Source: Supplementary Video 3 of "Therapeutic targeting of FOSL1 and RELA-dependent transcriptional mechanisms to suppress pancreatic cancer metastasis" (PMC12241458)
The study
The authors treat human pancreatic ductal adenocarcinoma cell lines with the inflammatory cytokine TNFα, the growth factor EGF, or both, and examine signalling, gene expression and cell migration.

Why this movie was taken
It belongs to a single-cell tracking migration assay. This file shows AsPC-1 cells treated with TNFα alone; companion movies show vehicle, EGF alone, and EGF plus TNFα. It is a single field at ×10 magnification. Cells appear as bright spots on a dark background; the text provided does not say what label makes them bright. The coloured outlines and lines appear to be the overlay of the automated cell tracking, with colours probably only separating individual tracks. The paper states imaging every 15 min over 48 h, but the file has 97 frames, which would fit 24 h at 15 min or 48 h at 30 min, so the interval is unsure. No clock or scale bar is visible in the frames supplied.

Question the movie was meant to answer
How do individual AsPC-1 cells move over time when treated with TNFα alone, compared with the other conditions?

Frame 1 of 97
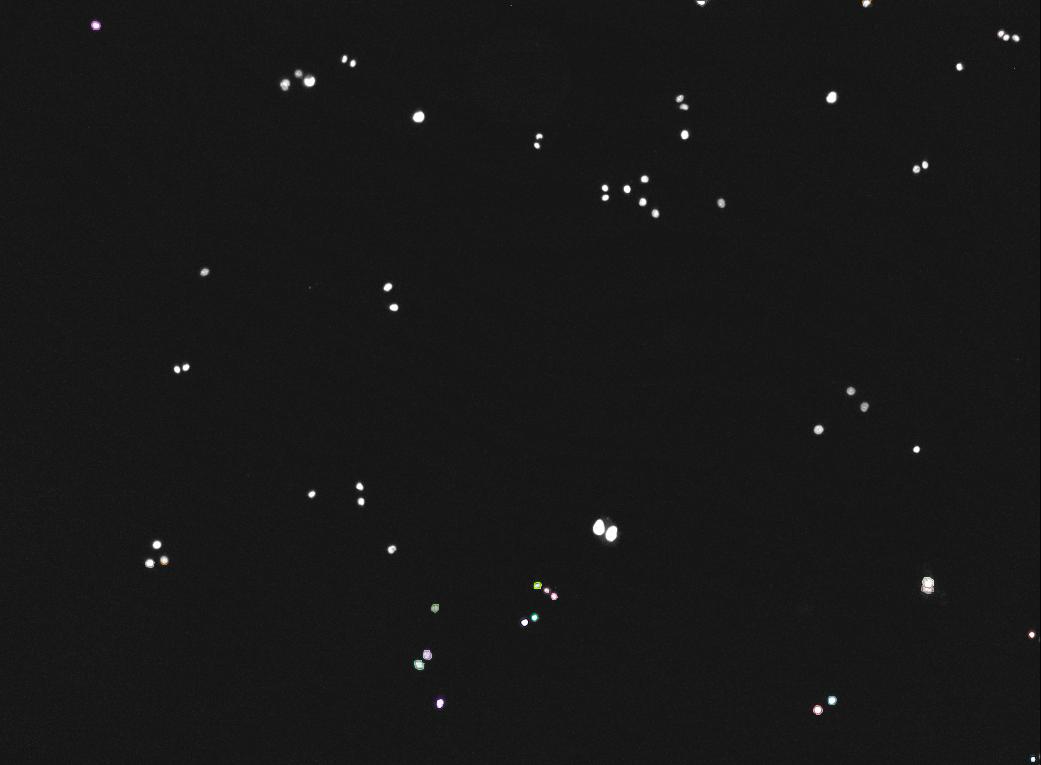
AsPC-1 cells, a line derived from the ascites of a patient with pancreatic ductal adenocarcinoma, are sparsely seeded here, and most have open substrate around them. An epithelial cancer cell of this kind crawls by pushing out an actin-rich front, gripping the substrate through integrins and retracting its rear by myosin contraction, while cell–cell adhesions hold neighbours together. AsPC-1 cells carry mutant KRAS, so some growth signalling is already on. TNFα, acting mainly through TNFR1, is known to activate NF-κB and stress kinases such as JNK and p38. The experiment probes whether that input alone makes cells move, without the EGFR stimulation of the companion movies.

The cells sit as singles, close pairs and small loose groups. The pairs could be recent daughters or cells that settled together; one frame cannot tell. The label probably marks nuclei, because the spots are compact ovals, some with mottled interiors like chromatin, and even near neighbours keep a gap that unseen cytoplasm could fill. If so, protrusions and cell contacts are invisible, and movement must be read from nuclear displacement. Nuclei differ widely in brightness and size, which could reflect label uptake, DNA content or cell state. No motility can be judged yet; this is the starting arrangement.

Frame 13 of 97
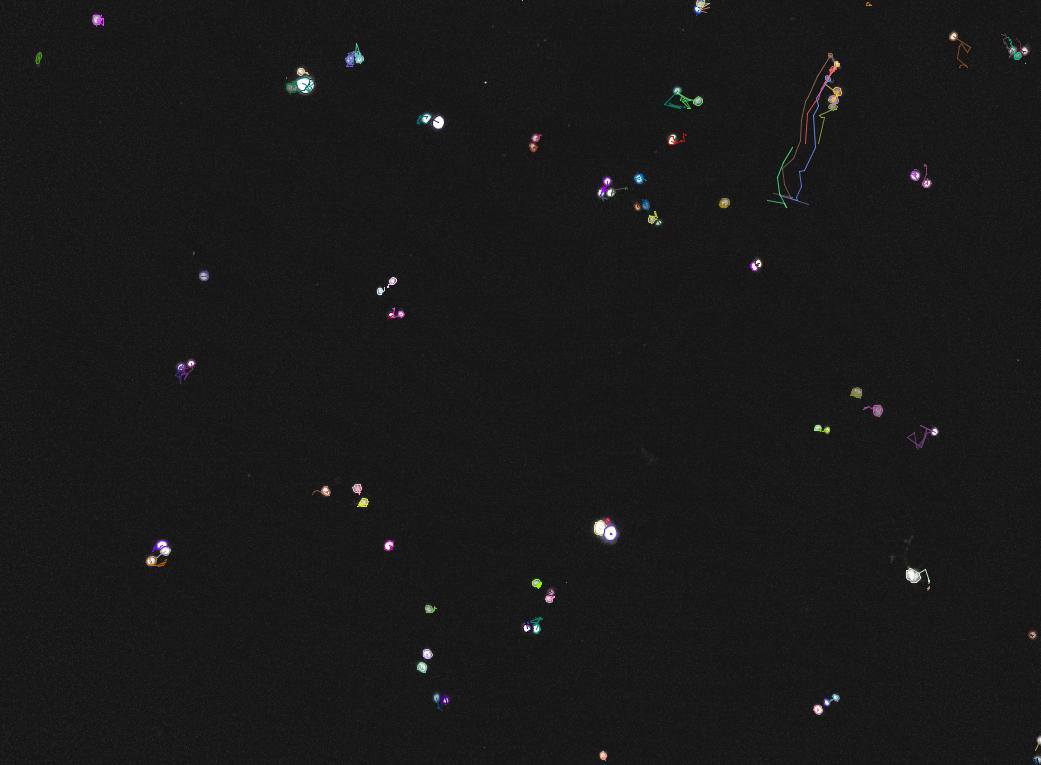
Under TNFα the cells are still dividing, while most crawl little: an isolated nucleus shifts only about 0.4 of a nuclear diameter per frame. Two neighbouring nuclei left of centre each resolve into a pair by about frame 10, as does one of the lower central singles. A right-hand one first becomes smaller and brighter, as condensing mitotic chromatin would, and is two by frame 12. This strengthens the nuclear-label reading and makes recent sisters a likely source of some starting pairs. Two larger, saturated spots in the upper field also open, one into two nuclei of unequal brightness and one into three, so those were probably clumps of cells separating rather than single divisions. Some short tracks therefore record daughters or neighbours moving apart rather than migration.

Most other nuclei make short, turning excursions. One small right-hand cell doubles back repeatedly, gaining little net distance, which fits unstable front–rear polarity. The near-parallel tracks streaming toward the top are not a cell group: they follow one thin, kinked, continuous thread with brighter knots, absent at the start, which the tracker splits into several objects. It is probably debris or released DNA carried in the medium, so its speed is not migration. Another bright cell appears in open space at frame 8, probably settling from suspension. TNFα's contribution cannot be isolated here.

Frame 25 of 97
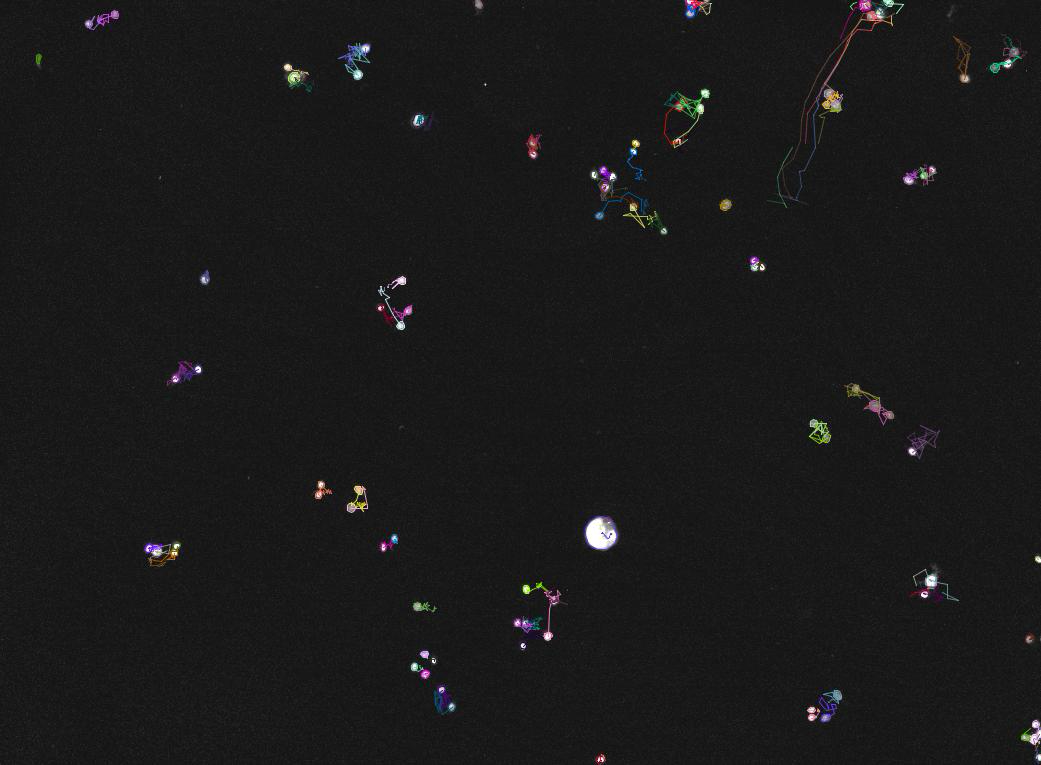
Under TNFα the population keeps proliferating, and its movement remains mostly local. A right-hand nucleus brightens, then resolves into two by frame 17; by frame 23 both daughters have moved beside the neighbouring cell, and one has returned by frame 25, so division feeds regrouping. Several left and lower singles have become pairs, and a lower pair is now four nuclei, probably through division of both cells.

The small pair near that regrouping turns around itself, tracing a tight loop with little net travel. Cell–cell adhesion could hold both cells while each pushes, as known for epithelial doublets. The small doubling-back cell stays confined too. Upper-centre cells spread modestly, and two neighbouring cells make late runs by separate routes to the pair above them, arriving by about frame 24.

The drifting thread reaches the top edge by about frame 17, then turns sideways, shortens and is lost among the cells there, as material catching on them would. The very bright central pair becomes one large round body by frame 22, and its footprint nearly doubles between frames 17 and 25. Expansion of this kind fits swelling of dying cells better than compaction of a clump, though saturation hides boundaries.

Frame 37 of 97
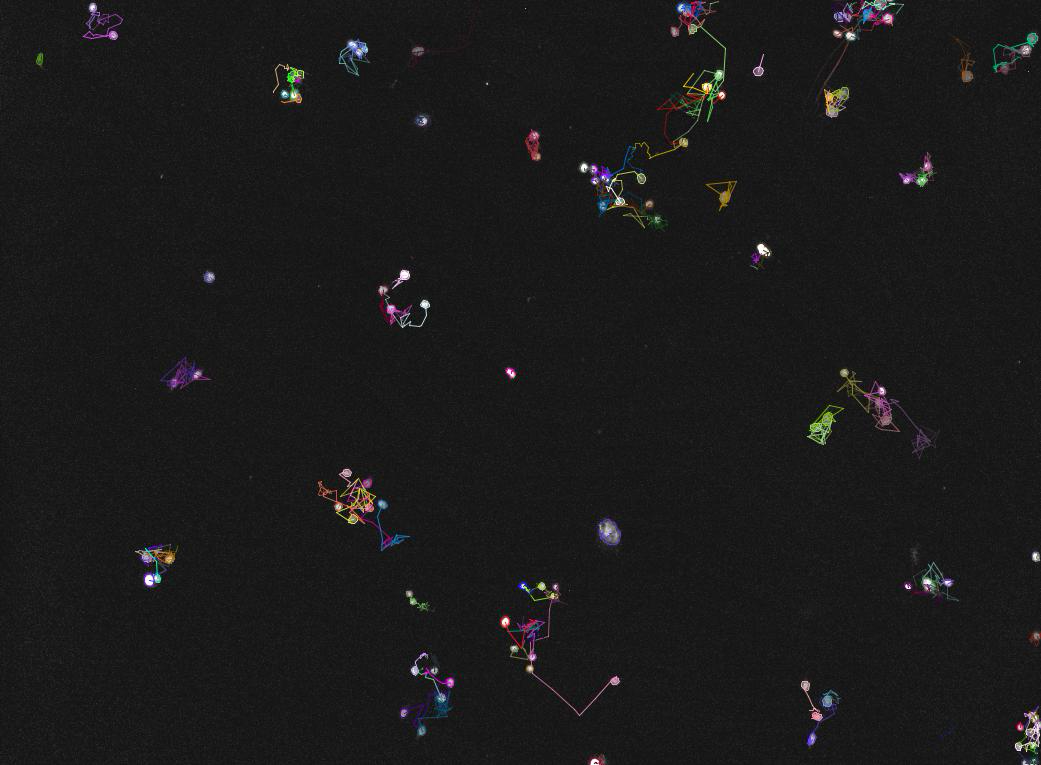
Under TNFα, AsPC-1 cells are now regrouping, mainly by short moves between neighbours. In the lower left, one cell of a pair crosses to the nearby cells by about frame 31 and its partner follows by frame 37, joined by one cell of the adjacent pair. The small doubling-back cell also leaves its spot after frame 31 and is beside the neighbouring group by frame 33, so its confinement was temporary. Once cells touch, cadherin adhesion could hold them; attraction or chance encounter could bring them together.

One lower-central cell does the opposite: it leaves its group, runs almost straight, turns sharply near frame 31, runs on until about frame 35, then nearly stops. This suggests polarity that persists over many frames, then is reset.

Division probably continues, as the lower-left single becomes two and the upper-left pair becomes about four. The oversized bright body dims, mottles and shrinks to about half its peak footprint while its neighbours stay bright, supporting a dying cell or clump losing label. A small bright doublet appears in open space, probably settling.

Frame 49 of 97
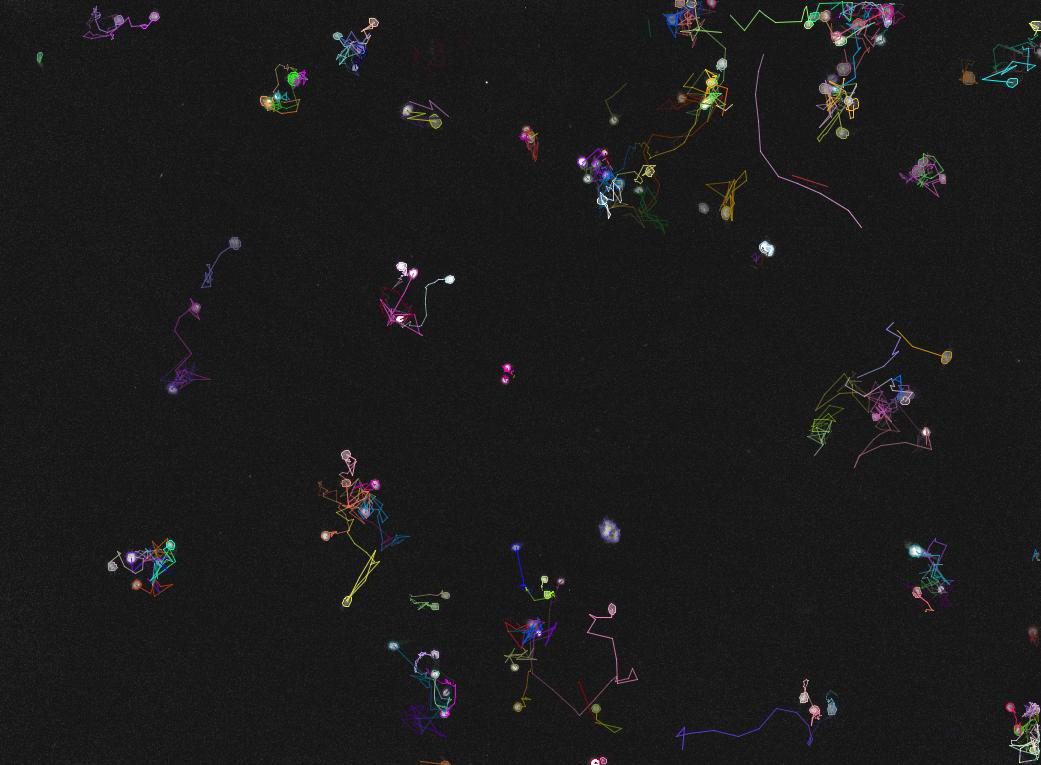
Under TNFα more cells now leave their neighbours, so movement shifts from local turning toward exchange between groups. Between frames 25 and 49 isolated nuclei step about 0.9 of a nuclear diameter per frame, twice their earlier pace. The circling right-hand pair abandons its loop and reaches the adjacent group by frame 41; one large nucleus then travels out beyond it, while another group member makes a detour and returns on the opposite side. A left-hand pair splits, one cell moving away as its partner stays. A lower-right cell makes a sustained outward run before its track is lost.

An upper-right single runs far through open space until frame 45. A cell then appears back along its path and, by frame 49, beside a formerly solitary neighbour: probably the same cell after reversing, its track broken. The lower-central cell's earlier stop was only a pause, because it turns and runs again.

These runs suggest that front–rear polarity persists, collapses and rebuilds. TNFα could loosen contacts through NF-κB-driven gene changes. In the vehicle companion field isolated nuclei slow slightly over the same frames, to about 0.3 diameters, so simple scattering with time is a weaker explanation, though each condition is one field. The oversized body shrinks and becomes irregular, consistent with dying.

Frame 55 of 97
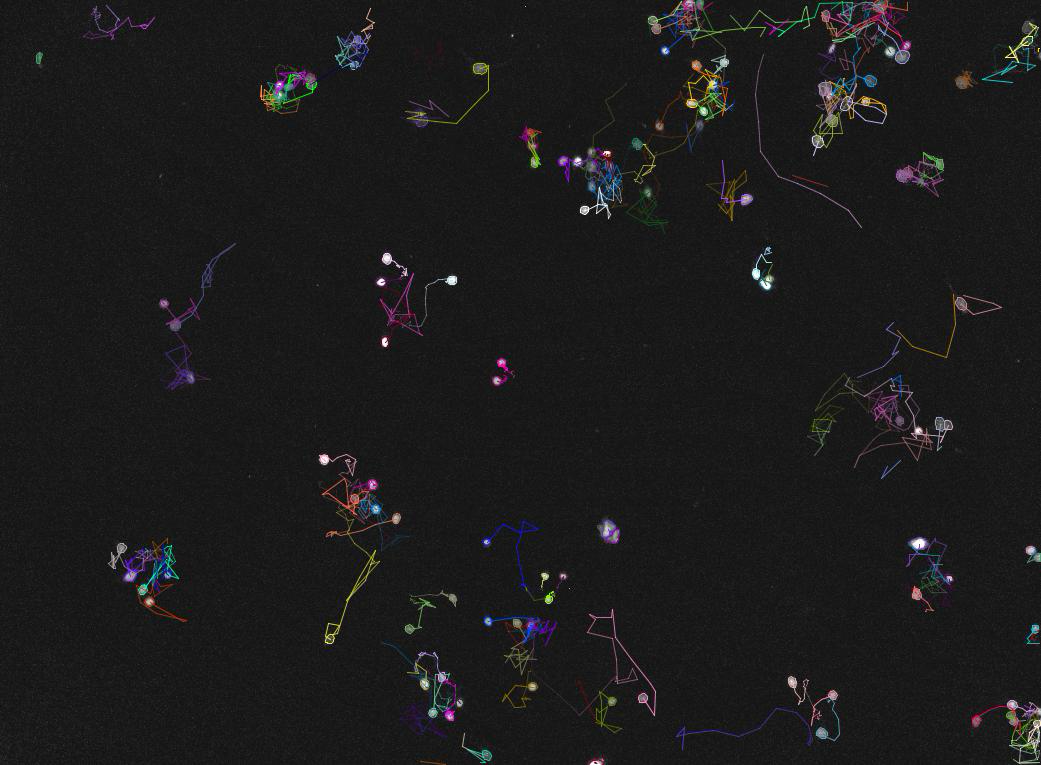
Under TNFα many cells that leave their neighbours now come back, so their runs work more as excursions than as lasting dispersal. The formerly solitary left-hand cell returns from its own excursion, passes its old spot and by frame 55 sits beside the earlier left-hand runner, which has doubled partway back and turned. A lower-left group member goes out until about frame 52, then returns. The lower-central runner also doubles back, and the far-right outward cell turns after about frame 53, if its broken track is one cell. By contrast, an upper-left cell leaves its partner, runs until about frame 54 and pauses. Unstable polarity would produce such reversals; residual adhesion or attraction to neighbours could also draw cells back, but the nuclei alone cannot separate these.

Two nuclei leave the right-hand group together: they already overlap at frames 49–50 and are clearly two by frame 53, so this is a pair moving out rather than a division seen here. A compact, very bright clump in open space opens into three nuclei by frame 52, perhaps as its cells spread on the substrate or one divides.

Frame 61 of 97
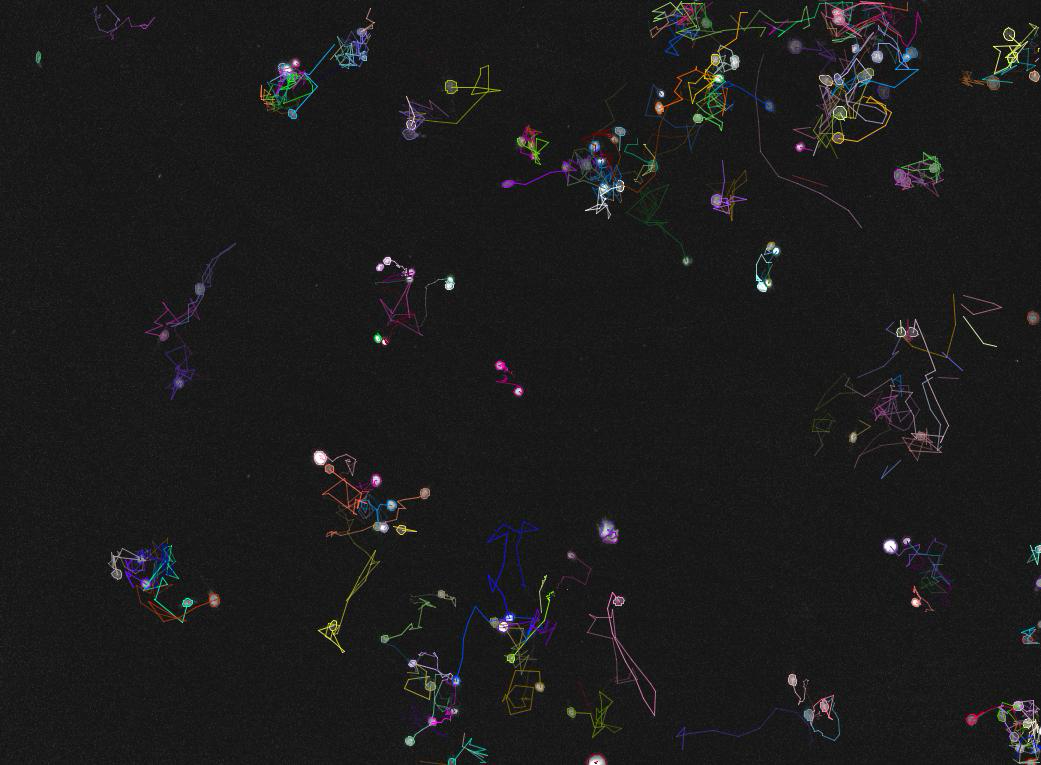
Under TNFα, neighbouring cells can move in company: the right-hand pair that left its group keeps both nuclei side by side, travels farthest between frames 56 and 59, then slows. Shared adhesion with aligned fronts would explain this, as would one cell pulling the other.

In the lower left, one cell repeats its earlier outward run and goes further, while a second follows much of its route. A lower-central cell crosses to the adjoining group as another returns to the group it left, so exchange runs both ways. Three upper-central cells strike out separately late on. The pink-tracked runner nearby retraces its path, and the paused upper-left cell heads partway back to its partner, again suggesting polarity that resets.

Proliferation probably continues, as the lower bright nucleus left of centre becomes two by frame 59. The small bright clump in open space loosens, its nuclei drawing apart, which supports cells spreading on the substrate.

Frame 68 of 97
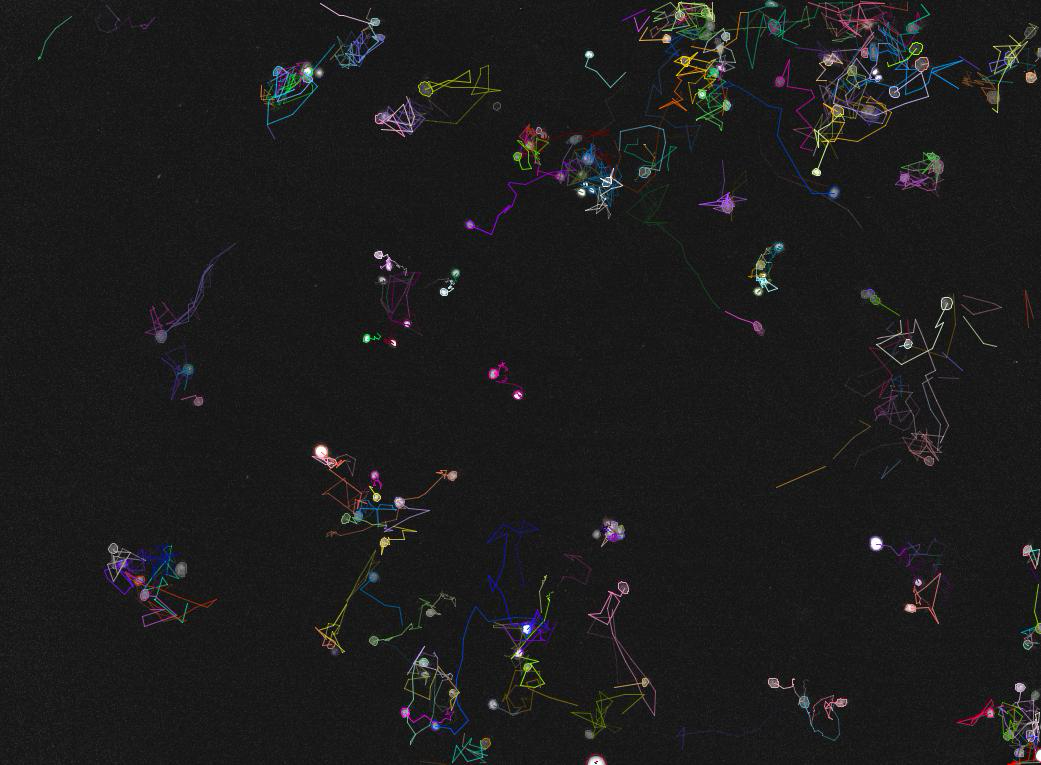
Under TNFα, some AsPC-1 cells now hold one direction long enough to disperse, while others still return. The three upper-central cells that struck out all go farther: one keeps nearly the same heading across open substrate toward the small bright cluster, one turns partway, and one waits until about frame 63, runs fast until frame 67, then slows. A stable actin front with rear contraction could sustain such runs. Losing neighbour contact could help, since contact commonly redirects epithelial fronts.

Both lower-left outward cells instead leave their outlying positions by about frame 65, apparently rejoining their group. A lower-central cell crosses past a solitary neighbour into open space.

The right-hand pair doubles back, moves together until about frame 66, then probably separates, so its company looks temporary; extra nuclei appearing beside it make identities uncertain. The oversized body becomes more irregular and partly fragmented, further supporting death, whose link to TNFα remains untested here.

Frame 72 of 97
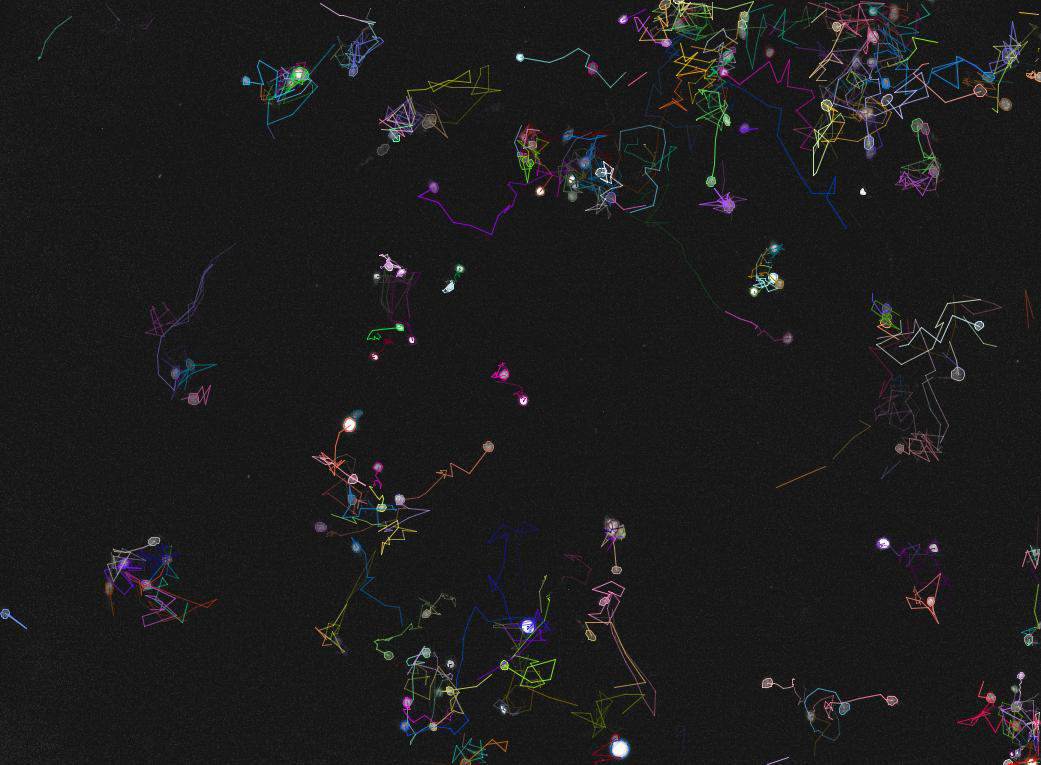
Under TNFα, dispersal and return run side by side. The long-distance upper-central runner, which slowed earlier, condenses to a compact, bright spot by frame 71. At frame 72 such a spot lies several nuclear diameters away, back across its path, so the cell has probably rounded and lost its grip. Rounding for mitosis also loosens adhesion, but a dying, condensed cell fits the sudden displacement at least as well. The runner bound for the small bright cluster veers away and turns sharply after frame 71, so its persistence has limits.

Other excursions end at neighbours: the large-loop cell apparently re-enters the central group from a new side by frame 72, and the left-hand cell joins the pair below it by about frame 71. Meanwhile a very bright cell leaves the lower-left group and stops beside a dim nucleus, another continues outward, and a lower-right cell runs clear. Such simultaneous opposing moves favour independently resetting polarity over a shared directional cue, without excluding TNFα tuning how often cells detach.

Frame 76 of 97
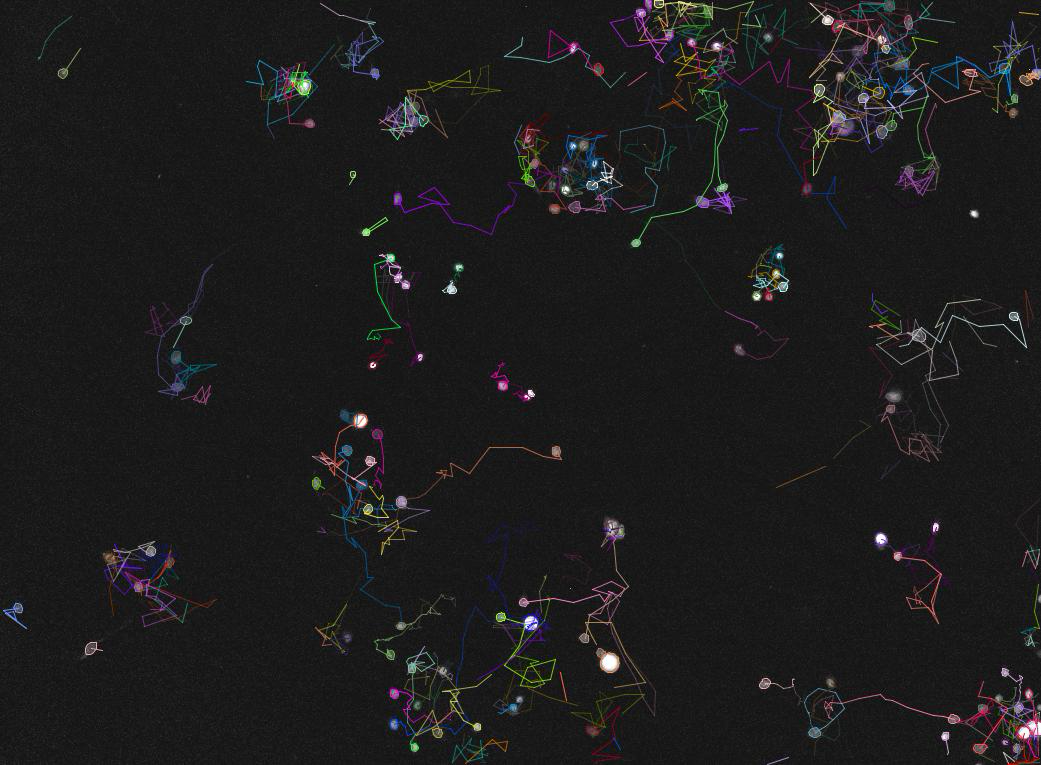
Under TNFα, AsPC-1 cells now use their runs to change neighbours, so dispersal from one group often feeds another. The lower-right cell that had run clear keeps going and reaches the edge of the dense corner group. A pink-tracked lower-central cell crosses steadily from frame 73 to beside the very bright solitary nucleus, while a green-tracked cell climbs to that same nucleus and slips past it. Such arrivals fit fronts that stay polarised until contact slows or redirects them, though attraction remains possible. The bright lower-left leaver stays beside its dim neighbour, perhaps held by new adhesion, whereas the runner into open space covers most of its distance by frame 74 and then slows without contact.

The condensed spot from the upper-central runner drifts on through open space in long steps without becoming two, so a detached, probably dying cell is likelier than a dividing one. The large, saturated body near the bottom edge moves abruptly upward, then sideways, after frame 73, outpacing these crawlers. A dim nucleus stays at its margin for much of the move, so it may be a rounded cell attached to a moving neighbour; displacement in the medium remains possible.

